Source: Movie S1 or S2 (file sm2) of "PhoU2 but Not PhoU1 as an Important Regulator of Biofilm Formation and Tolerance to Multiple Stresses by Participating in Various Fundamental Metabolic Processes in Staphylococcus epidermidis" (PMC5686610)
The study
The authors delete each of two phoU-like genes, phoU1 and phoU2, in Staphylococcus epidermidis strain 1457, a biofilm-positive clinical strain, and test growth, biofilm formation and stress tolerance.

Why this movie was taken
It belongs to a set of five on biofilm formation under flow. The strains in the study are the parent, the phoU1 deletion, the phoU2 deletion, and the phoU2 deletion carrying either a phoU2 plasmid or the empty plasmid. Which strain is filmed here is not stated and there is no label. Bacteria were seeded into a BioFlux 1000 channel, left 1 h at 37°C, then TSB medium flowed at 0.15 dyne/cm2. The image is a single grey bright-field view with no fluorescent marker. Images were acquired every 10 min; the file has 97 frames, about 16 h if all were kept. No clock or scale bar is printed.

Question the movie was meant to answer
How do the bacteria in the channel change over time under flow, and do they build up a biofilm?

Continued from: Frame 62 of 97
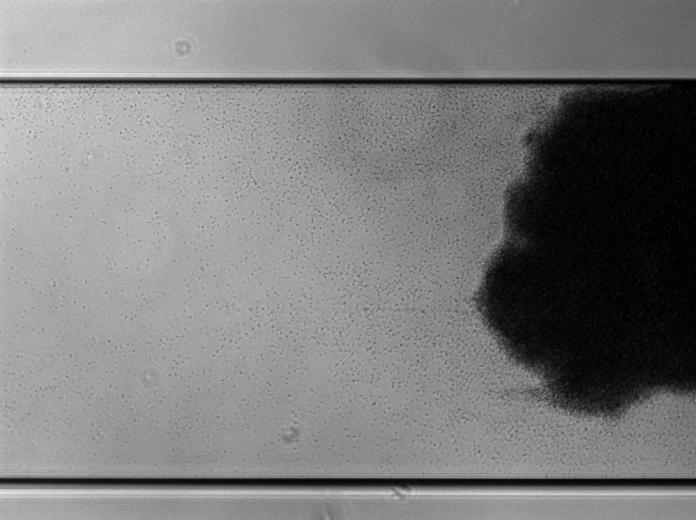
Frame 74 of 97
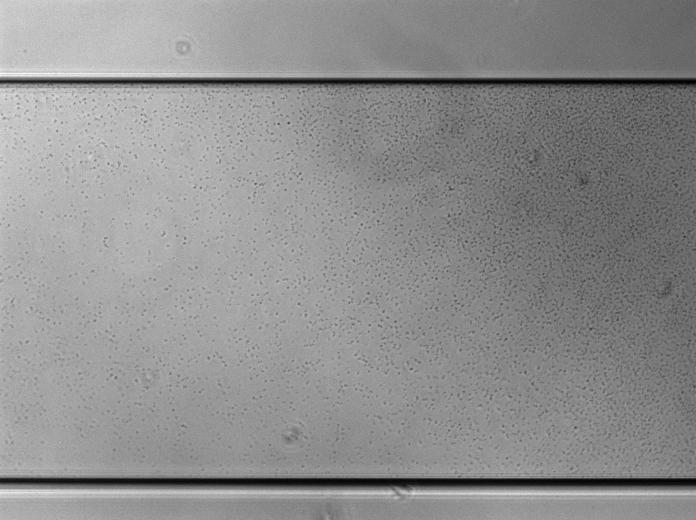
The last large staphylococcal mass creeps out of view as a cohesive body and leaves almost no attached cells behind. From frames 62 to 68 its lobes keep their shape while it advances steadily, about 0.15 of the channel's width every 20 min, far slower than the preceding slip. It is gone by frame 70. Residual adhesion probably yields gradually here, making this more like sliding under drag than the earlier stick and slip.

Many single cells fill the vacated space, more than twice as many downstream as upstream, but they are not a bound carpet. Fewer than one in ten keeps its place over ten minutes beyond what chance would give, although about nine in ten of the freshly seeded cells did. They are suspended, or rest so loosely that flow or Brownian motion moves them, and are probably shed from the biofilm or carried from upstream. Why they are denser downstream is unclear; depth of focus could contribute. Streaks trailing the lobes travel with the mass and fade by frame 72, favouring transient strands.

No microcolony begins over these two hours, as expected if cells do not attach. One small clump lodges by frame 72 without clear growth; the other dark spots are marks already in place at frame 1.

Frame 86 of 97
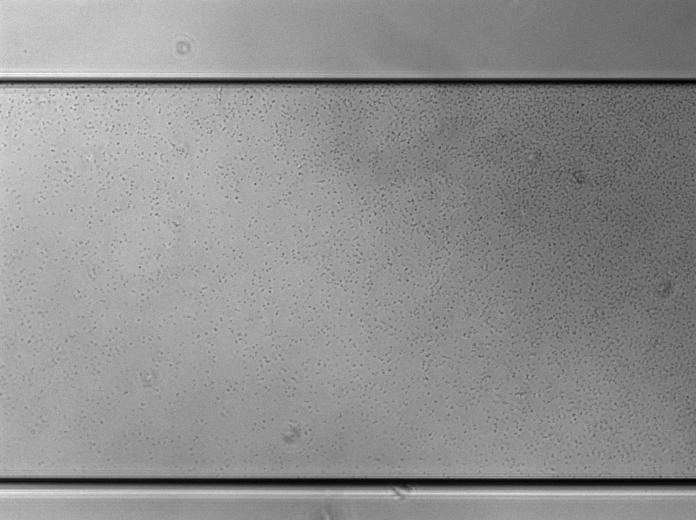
The staphylococci remain as loose single cells and do not rebuild a biofilm. Over these two hours their number barely changes, steady upstream and about 5% lower downstream, still sparse upstream and denser downstream, with no site thickening into a microcolony. Their arrangement, however, is new in every image: almost no cell keeps its place for ten minutes. The steady number is therefore a population in constant exchange, not a resting layer.

The same channel gives a telling comparison: after seeding, cells held their places, grouped by about 2 h and stacked by about 4 h, whereas roughly 4 h after the sloughing they have not even settled firmly. Without attachment, daughters cannot collect at a site, which is enough to explain the absence of regrowth whether or not the cells divide. They may be dead, short of adhesins, or kept from settling by flow, and the surface may have been altered by the biofilm that slid over it. The one lodged clump stays about the same size.

No large aggregates arrive now, so upstream biofilm may be exhausted or washed away. The exchange shows that cells move, but Brownian motion could do this in still medium, so it does not prove that TSB is flowing.

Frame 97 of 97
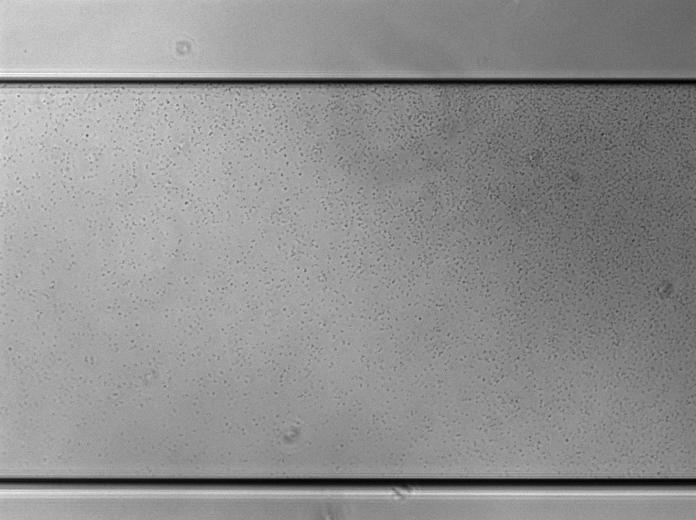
The staphylococci end the movie as loose single cells, not a rebuilt biofilm. Over this last stretch of nearly two hours they keep the upstream-sparse, downstream-dense pattern, with slightly fewer downstream, yet almost no cell stays in place for ten minutes and no site stacks into a microcolony, now about 6 h after the main sloughing. The one lodged clump in the dense region becomes smaller and fainter, probably losing cells, though focus may contribute; the spots near it are fixed marks. Net accumulation on the floor is therefore near zero because cells are not being retained, whether they are dormant, dead or dividing.

Across the run, this strain did build a thick biofilm, through local growth plus capture of aggregates, but the mass held together better than it held the channel, so it slid away whole and took or dislodged nearly all the attached cells. That points to weak surface anchoring or high drag on a plug more than to failed cell-to-cell cohesion. Whether phoU1 or phoU2 matters here needs comparison with identified strains; this movie alone cannot say.

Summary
*Staphylococcus epidermidis* built a biofilm from attached cells, enlarged it with drifting aggregates, then lost it by sloughing. Times assume every 10-min image was kept. Scattered cells held their places and multiplied without clear lag, grouped by about 2 h and stacked into microcolonies by 3-4 h, best explained by division with daughters held together. At about 4 h 10 min a large aggregate arrived, too quickly for growth. It crept, slowed and merged with neighbours, while shear and passing clumps cleared much of the floor. From about 6 to 8 h 50 min the anchored mass expanded, even against the flow, and nearly sealed the channel. By about 9 h 10 min another huge mass had shoved it downstream. The plug then stretched, lost wall contact, moved by stick and slip and largely broke away by 10 h. The last large mass had left by 11.5 h. Afterwards many single cells were in view to 16 h, but almost none kept its place for ten minutes: they were loose or suspended, not an attached layer. Cohesion, probably from PIA, proteins or DNA, outlasted adhesion; none of these is visible.

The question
The bacteria do build up a biofilm under flow, but do not keep it. Frames 1-25 show attached cells becoming multilayered microcolonies, frames 26-34 capture and merging, frames 37-54 outward growth, frames 56-62 displacement and sloughing, and frames 70-97 loose single cells with almost no retention. The movie answers clearly how biomass changes in this view. It answers only partly how much comes from growth, because aggregates arrive from elsewhere and thickness, viability and actual flow are unmeasured. Another unlabelled movie of the set (file 1) follows the same course, with dense plugs gone by frame 60 and loose cells afterwards, so the sequence is not unique to this channel. File 3 forms only sparse clumps. Without strain labels or more replicates, these differences cannot be assigned to phoU1 or phoU2.

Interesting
First, cohesion outlasts adhesion: whole masses slide with their lobes and folds intact (frames 26-31, 57-62). I am confident of the sliding, less of its cause, which could be weak anchoring or high drag on a plug. Stepping shear while measuring pressure, with DNase, dispersin B or protease treatment, would test which bonds matter.

Second, the anchored mass advances against the flow and shows dark creases by about frame 46 (frames 37-54), suggesting that confined growth generates compressive stress. I am fairly confident of growth and unsure about buckling. Tracking embedded beads in 3D, with and without a growth inhibitor, would test both.

Third, cells in view after sloughing do not hold on: over ten minutes fewer than one in ten stays in place beyond chance, whereas about nine in ten of the seeded cells did. This alone can explain why no microcolony forms for about 6 h. The contrast is clear; its cause is not. Dead cells, missing adhesins, an altered surface, or seeding without flow versus settling in flow could explain it, and still medium with Brownian motion would also keep cells moving. Second-scale imaging with tracer beads would separate drift from diffusion; live/dead staining, then stopping flow for an hour as at seeding, would test whether these cells can attach again.

